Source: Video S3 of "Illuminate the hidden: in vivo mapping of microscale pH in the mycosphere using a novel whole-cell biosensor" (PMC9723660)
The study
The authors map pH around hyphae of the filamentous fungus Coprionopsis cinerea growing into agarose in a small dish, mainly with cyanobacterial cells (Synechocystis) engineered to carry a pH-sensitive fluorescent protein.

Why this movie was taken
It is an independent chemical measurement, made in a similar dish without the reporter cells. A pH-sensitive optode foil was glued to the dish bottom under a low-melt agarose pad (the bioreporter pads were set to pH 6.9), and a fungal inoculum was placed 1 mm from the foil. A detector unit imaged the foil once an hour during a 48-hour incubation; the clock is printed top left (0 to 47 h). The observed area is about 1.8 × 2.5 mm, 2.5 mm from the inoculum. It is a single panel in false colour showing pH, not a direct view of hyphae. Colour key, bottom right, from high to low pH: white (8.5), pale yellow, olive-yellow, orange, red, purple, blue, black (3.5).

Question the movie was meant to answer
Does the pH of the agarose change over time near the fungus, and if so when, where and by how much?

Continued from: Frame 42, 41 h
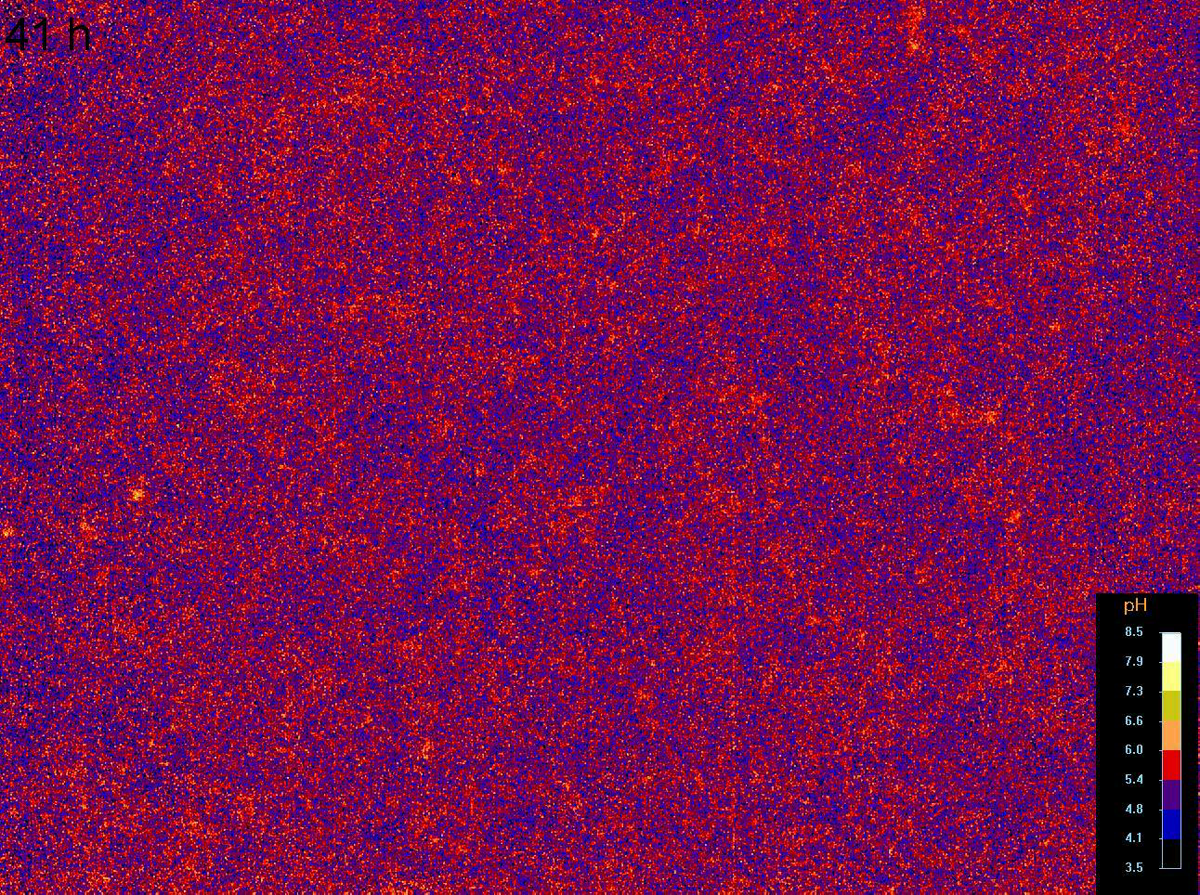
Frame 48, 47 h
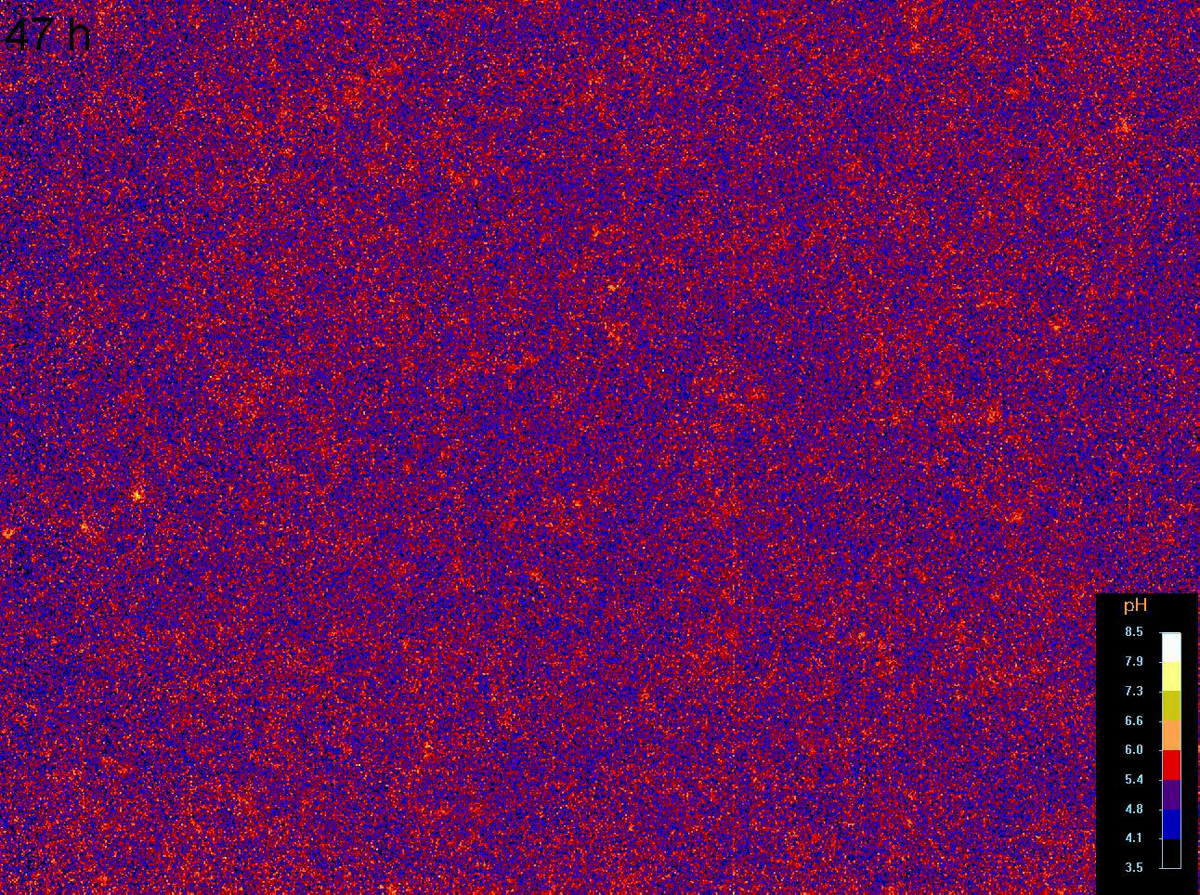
The agarose is still acidifying when the recording ends, so if the change is chemical, the acid load has not yet been balanced by buffering or loss. Readings of 4.8–5.4 are now the commonest, 4.1–4.8 has spread further at the expense of 5.4–6.0, and specks below 4.1 are more frequent. The average is about 5.2, another 0.1 units down. The slower pace of about 0.02 units per hour that began near 36 h continues and has not become a plateau.

Over 47 h, pH fell by roughly 1.7–1.8 units, a 50- to 60-fold rise in free protons, gradually and almost everywhere together. Slightly lower side margins, by about 0.05 units, and fixed high spots persist, but no front or hypha-shaped zone appears. The simplest fungal explanation is a mycelium releasing protons, organic acids or CO₂ that diffusion spreads through the gel, blurring any local sources. The end value is close to the pH 5.0 measured by reporter cells on C. cinerea hyphae in a microfluidic device, where fungus-free controls stayed near 7.2 (PMC9224906). A fungus-free pad imaged on this foil would still be needed to exclude sensor drift, and the map cannot identify the acid.

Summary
Fungi commonly acidify their surroundings by pumping protons, secreting organic acids and respiring CO₂; diffusion spreads these products while buffering resists the pH change. The foil reports the net pH of the agarose, but shows neither the Coprionopsis hyphae nor which acid is present.

At 0 h the agarose was near neutral, averaging about pH 6.9–7. It then acidified gradually: the average was about 6.35 at 12 h, 5.86 at 24 h, 5.4 at 35 h and 5.2 at 47 h, when 4.8–5.4 was the commonest class. These averages are estimates from broad, noisy colour classes. The fall ran at just under 0.05 units per hour until about 18 h, then about 0.04, and slowed to about 0.02 after about 36 h, but never reached a plateau or reversed. Because pH is logarithmic, free protons probably rose 50- to 60-fold.

The whole area changed nearly in parallel, with no moving front or hypha-shaped zone. One side margin began 0.1–0.15 units lower, and its lead faded to about 0.05, while the opposite margin became slightly lower late on. A mycelium releasing acid or CO₂ that spreads through the gel fits this pattern, but sensor drift could mimic it.

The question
Partly answered. Measured pH does change: it falls by roughly 1.7–1.8 units over 47 h. The fall is already under way in the first hours and continues to the end. It occurs across the whole observed area, with only small offsets at the side margins that may reflect the foil or illumination.

The movie does not show that the fungus caused the fall, because no fungus-free foil is shown and hyphae are invisible. Indirect support exists: reporter cells in fungus-free microfluidic controls stayed near pH 7.2, while those on C. cinerea hyphae fell from 6.3 to 5.0 (PMC9224906). The movie also cannot show how pH varies with distance from hyphae. Values below about 5 are less certain because readings scatter widely.

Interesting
1. Acidification starts within hours, probably before hyphae could grow 2.5 mm; in a companion reporter movie hyphae enter the view only at about 24 h. The mycelium may condition gel ahead of its tips. The early fall is well supported, its fungal origin weakly: reporter cells shift by a similar amount in the first 6 h in the companion movie where no hyphae ever appear, and differ strongly only later. That movie's fungal status and the calibration of the shift are not given here. Image hyphae and foil together, with fungus-free and killed-inoculum pads, and vary the inoculum distance.

2. No hypha-shaped acid zone appears, even late. Acid may spread faster than local gradients can build, or no hyphae may lie close to the foil. Planar foils also typically resolve no finer than about 150 µm (PMC9224906), whereas reporters on C. cinerea found tips 0.7–0.9 units more acidic than older hyphae (PMC9224906). The absence of bands wider than about 40 µm and differing by more than about 0.1 units is fairly certain; its cause is not. Raise the buffering to sharpen gradients, and compare with reporter cells touching hyphae.

3. Acidification slows after about 36 h but neither plateaus nor reverses by 47 h, so acid supply may keep pace with a growing mycelium, with no sign that ammonia release dominates. The slowing may reflect the logarithmic scale, buffering or a foil nearing the end of its range. Confidence is low to moderate because of possible drift. Measure CO₂ and organic acids, flush the headspace with CO₂-free air, inhibit the H⁺-ATPase, and compare ammonium with amino-acid feeding over longer recordings.

